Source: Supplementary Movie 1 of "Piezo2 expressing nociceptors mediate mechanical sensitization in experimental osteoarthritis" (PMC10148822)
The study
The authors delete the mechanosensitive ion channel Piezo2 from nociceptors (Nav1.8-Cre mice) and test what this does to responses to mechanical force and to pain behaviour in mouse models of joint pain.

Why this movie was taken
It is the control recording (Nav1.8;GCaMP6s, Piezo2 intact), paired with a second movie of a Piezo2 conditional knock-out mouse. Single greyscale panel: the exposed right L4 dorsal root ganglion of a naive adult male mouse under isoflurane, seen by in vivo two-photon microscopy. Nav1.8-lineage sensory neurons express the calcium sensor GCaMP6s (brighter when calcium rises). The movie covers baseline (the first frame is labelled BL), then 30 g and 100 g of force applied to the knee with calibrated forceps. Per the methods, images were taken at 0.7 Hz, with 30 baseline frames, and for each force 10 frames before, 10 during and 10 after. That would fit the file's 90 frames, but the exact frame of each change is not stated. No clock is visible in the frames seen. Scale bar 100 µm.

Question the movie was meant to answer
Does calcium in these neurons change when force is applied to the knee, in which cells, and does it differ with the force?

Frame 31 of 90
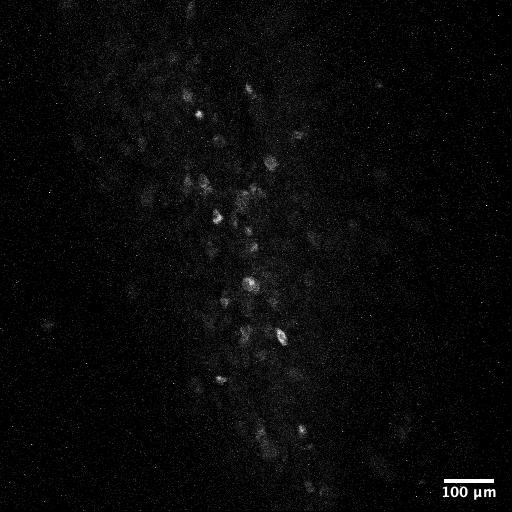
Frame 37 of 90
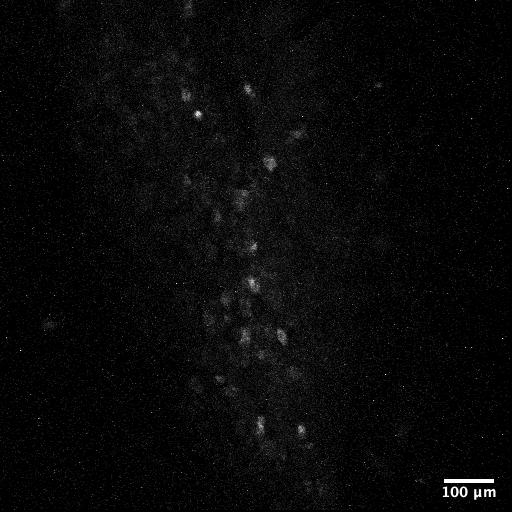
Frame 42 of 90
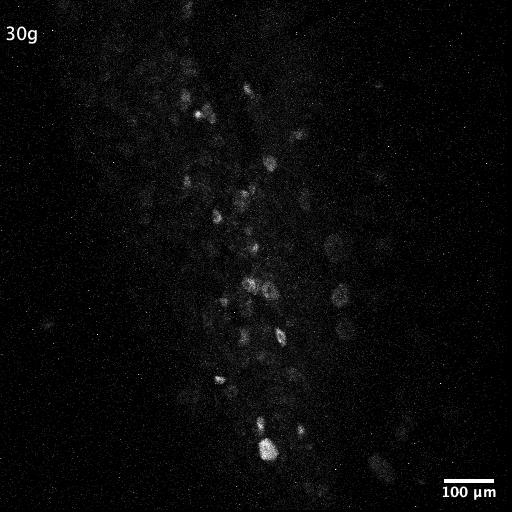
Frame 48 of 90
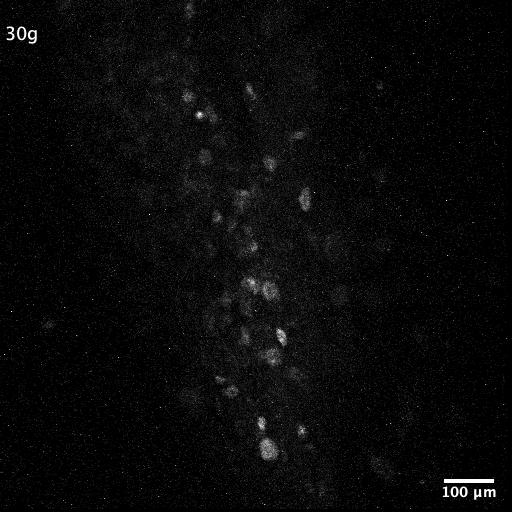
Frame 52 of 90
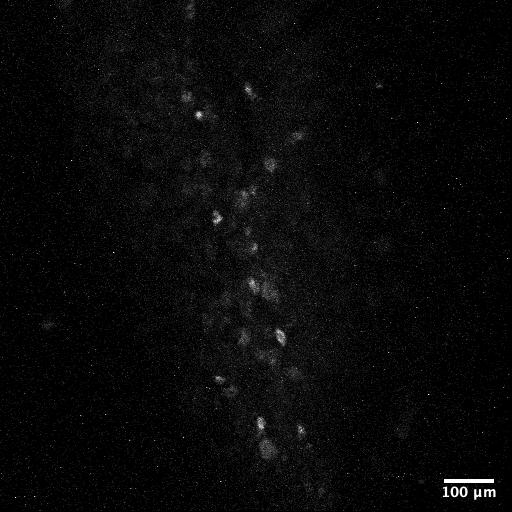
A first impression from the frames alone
A small neuron flares at every mechanical transition, including both releases. Frames: this soma brightens at both segment openings (31 and 61-62), at both squeeze onsets (41-44 and 71-73) and after both releases (about 52-54 and 83), fading in between even when force is maintained. Six rises linked to transitions make chance unlikely. Established: most Nav1.8-positive mechanoreceptors in mouse paw skin are high-threshold and adapt slowly [PMC9990257]. Inference: this looks like a rapidly adapting on-off afferent in the Nav1.8 lineage, perhaps skin under the forceps or an ending sensitive to movement, rather than a detector of steady painful force. If so, it could inflate counts of force-evoked nociceptors.

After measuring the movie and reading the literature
A few neurons flare at squeeze and release
In one mouse's sensory ganglion, 3 of 58 nerve cells that brightened when the knee was squeezed did so at both squeezes and again after both releases; why they respond to release, and why they were already bright when recordings opened, was not tested.

What cannot be tested comes first: there is no limb or force trace, no controlled unloading, no light-touch test on these cells and no second control movie. The cause of the flares is therefore inferred.

What is seen is solid. The cell at x 220, y 379 is dark through baseline, flares at both squeezes, falls to about a third under the force label, and flares again after both releases. It is also already bright and fading at the first frame of both force recordings (31, 61); those two carry no force label and their rise is not on film. The changed area stays in place to within 2 px, the surround is flat, and neighbouring large cells dim as it brightens at release, so movement and focus are poor explanations.

How general is it? Of 58 distinct ROIs that rise at a squeeze, 3 do so at both squeezes and both releases; 5 rise at both releases, against 0 at each of six control offsets. Another 6 rise at one release only, but hold-period controls give 6-9 such events, so these are not secure. My first impression that release cells are all small did not hold: 6 of 11 small cells against 5 of 47 larger ones respond to release, a bias and not a rule, with rough areas. Some cells with release flares miss other transitions.

The likeliest reading is afferents tuned to change in contact, force or leg position. The first reader's on-off idea fits; 'rapidly adapting' needs spikes, which 1.4 s frames cannot give. Opening flares accompany release flares (8 of 11 against 8 of 47) and are absent at baseline onset in the cells checked, which suggests forceps handling. Against this, the Methods state at least 3 min recovery and return to baseline. Slip or rebound of hand-applied forceps could equally be the stimulus at release.

The Piezo2 knock-out movie shows no such cell (0 of 1 movie), but with few responders and a shifting field, so nothing follows about Piezo2.

The paper does not discuss this in the passages read; its Fig. 2d heatmap shows the unlabelled activity at about frames 31 and 61. Some ROIs (11 of 46 at 30 g, 10 of 63 at 100 g) carry a fading flare before force, yet rise again at force, so no count is shown to be wrong.

On-off firing is known for A-beta touch afferents. Nav1.8-lineage paw afferents are almost all slowly adapting, so these few cells are a modest new case from one mouse.

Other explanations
1. Limb or skin movement, slip or rebound as hand-applied forceps open: about 45% as the physical cause; overlaps with the best explanation and cannot be separated without a limb trace.
2. Ganglion motion or focus: <3%. Same centroid and area, opposite changes in neighbours.
3. Scan-onset or light effect for the two openings: about 10-15%. None at baseline frame 1 in the cells checked, though the baseline may have been trimmed (1 ROI there does decay from its start); cannot explain releases.
4. Display rescaling at frame 31 (frame-to-frame noise 10.3 to 8.3): <3% for the flare, which decays within the segment.
5. Chance spontaneous activity: about 1% for the 3 full-pattern cells; higher for single-release cells, where hold-period controls reach 9 of 58.
6. Slow adaptation plus calcium clearance: can explain the fall in the hold, not the release rise.
7. Temperature change from metal forceps: about 10%, untested.

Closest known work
Nearest opened: PMC11753759: A-beta RA-LTMRs fire at onset and offset of indentation, C-LTMRs are sustained. Same on-off timing; differs in being skin and an A-beta class.
PMC9990257 (opened): Nav1.8-ChR2 paw mechanoreceptors were slowly adapting in almost all recordings; differs in site and in recording spikes.
PMC11826069 (opened), PMC5106201 (opened): in vivo L4 DRG GCaMP with touch or pinch; no release response in the passages read.
PMC8025346 (opened): same group, joint injection.
PMC9289451: abstract only, RA-LTMR transient responses.
The group's 2018 forceps paper was not found by search.
What is left as new: on-and-release calcium rises in 3 of 58 Nav1.8-lineage responders during knee squeeze, in one mouse.

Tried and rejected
Motion, bleed-through, saturation, rescaling. Scan onset. A >4 SD baseline count (32 of 52 already active) dropped because display scale changes at frame 31. Loose release counts (15 and 20 ROIs) dropped, as control windows gave up to 8. 'All release cells are small', based on seven chosen cells against six, failed the systematic test: 5 of 11 are not under 300 µm2. Single-release cells not relied on, since hold-period controls gave 6-9 of 58. CKO release hits are artefacts.

